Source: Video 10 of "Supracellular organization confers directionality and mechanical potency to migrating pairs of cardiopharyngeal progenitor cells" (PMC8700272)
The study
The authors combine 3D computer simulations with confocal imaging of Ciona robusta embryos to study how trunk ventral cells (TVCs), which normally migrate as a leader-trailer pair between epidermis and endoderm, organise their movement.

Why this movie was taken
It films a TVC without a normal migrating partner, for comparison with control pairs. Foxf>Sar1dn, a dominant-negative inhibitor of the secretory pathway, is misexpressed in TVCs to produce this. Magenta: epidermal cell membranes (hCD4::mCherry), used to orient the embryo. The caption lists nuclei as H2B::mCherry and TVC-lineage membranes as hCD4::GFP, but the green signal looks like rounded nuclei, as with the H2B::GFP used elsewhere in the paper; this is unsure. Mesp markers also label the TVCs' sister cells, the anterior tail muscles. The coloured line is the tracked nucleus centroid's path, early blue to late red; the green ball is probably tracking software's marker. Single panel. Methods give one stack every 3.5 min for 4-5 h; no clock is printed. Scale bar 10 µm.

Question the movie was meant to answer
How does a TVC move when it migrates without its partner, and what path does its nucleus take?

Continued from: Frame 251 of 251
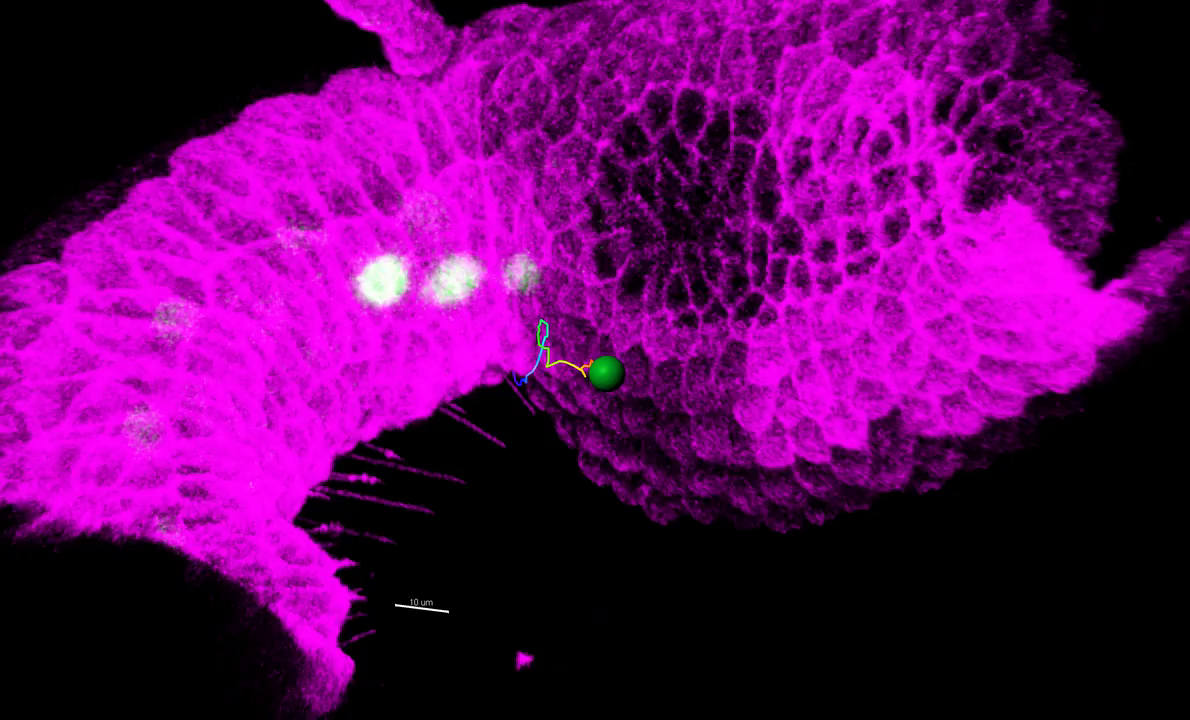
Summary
Trunk ventral cells (TVCs) normally migrate into the trunk as a leader-trailer pair between epidermis and endoderm, and contact helps hold a shared polarity. Here Foxf>Sar1dn blocks ER export in TVCs, and one cell without a normal partner was tracked. No clock is printed. The image renews only every six frames, giving about 42 stacks; at one stack per 3.5 min that is about 2.4 h, or roughly 0.6 min per frame.

The tracked TVC stayed almost still until about frame 50. It then moved in steps toward the level of its Mesp-lineage neighbours, with a long pause from 78 to 107, reaching its furthest sideways position by frame 114. It retreated, mostly after 132, until about 165, then turned trunkward from 174. It advanced with sidesteps until about 234 and nearly stopped.

Meanwhile the other lineage cells spread into a row along the tail, and the tail epidermis bent and reshaped beside the trunk. That movement may have carried the TVC during the early loop; it explains the late advance less well, because the main trunk margins and nearby epidermis hardly moved along that axis.

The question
The movie answers this partly. The path is clear: the nucleus makes a narrow sideways loop (frames 50-165), then a kinked advance into the presumptive trunk (174-234). Net displacement is 17-18 µm in projection, about a third of the roughly 50 µm path. In the study's control movie the two cells each make about 15 µm net from 26-30 µm of track, over 27 stacks. This TVC therefore moves less directly, mainly because of its loop; its return and final advance are about as straight as the control tracks. Frames 72, 114, 180 and 251 show this best.

How it moves is less clear. Nuclei reveal neither protrusions nor contacts, and embryo rolling may contribute to the loop. Early isolation is not established either: a dim lineage nucleus lay within 5-6 µm of the TVC in projection at frames 96-126, and only the late advance is clearly made far from all neighbours. With one embryo of each kind, and Sar1dn not assigned to particular cells, poor persistence cannot be attributed to isolation alone.

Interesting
1. The neighbouring lineage cells change from a cluster (frame 1) to a row spaced about 13 µm apart (frame 251), and two exchange order: the dim nucleus, first on the trunkward side of the compact bright one, ends tailward of it. Anterior tail muscles may be elongating or intercalating past a left-behind TVC, or rolling may slide cells at different depths past each other. The two tailward nuclei are larger, as expected if they are the muscles. The spread is fairly certain; the identities are probable only. Lineage-specific reporters and membrane labelling in 3D would test this.

2. Parallel epidermal threads extend from the inner edge of the bent tail from frame 210 and reach about 23 µm. Their tips hold nearly still while the tail surface recedes, which favours retraction fibres or tethers over growing protrusions; what holds the tips is unknown. Faster imaging with F-actin and matrix labels, plus laser cutting to test tension, would show this.

3. A spaced row of fainter reporter-positive nuclei comes up along the tail from about frame 180 and is clear by 216. They are probably other tail muscle cells with weak Mesp reporter expression, but signal rising as deep nuclei turn toward the surface would look similar. Co-labelling with a muscle marker, with depth measured in 3D, would decide.

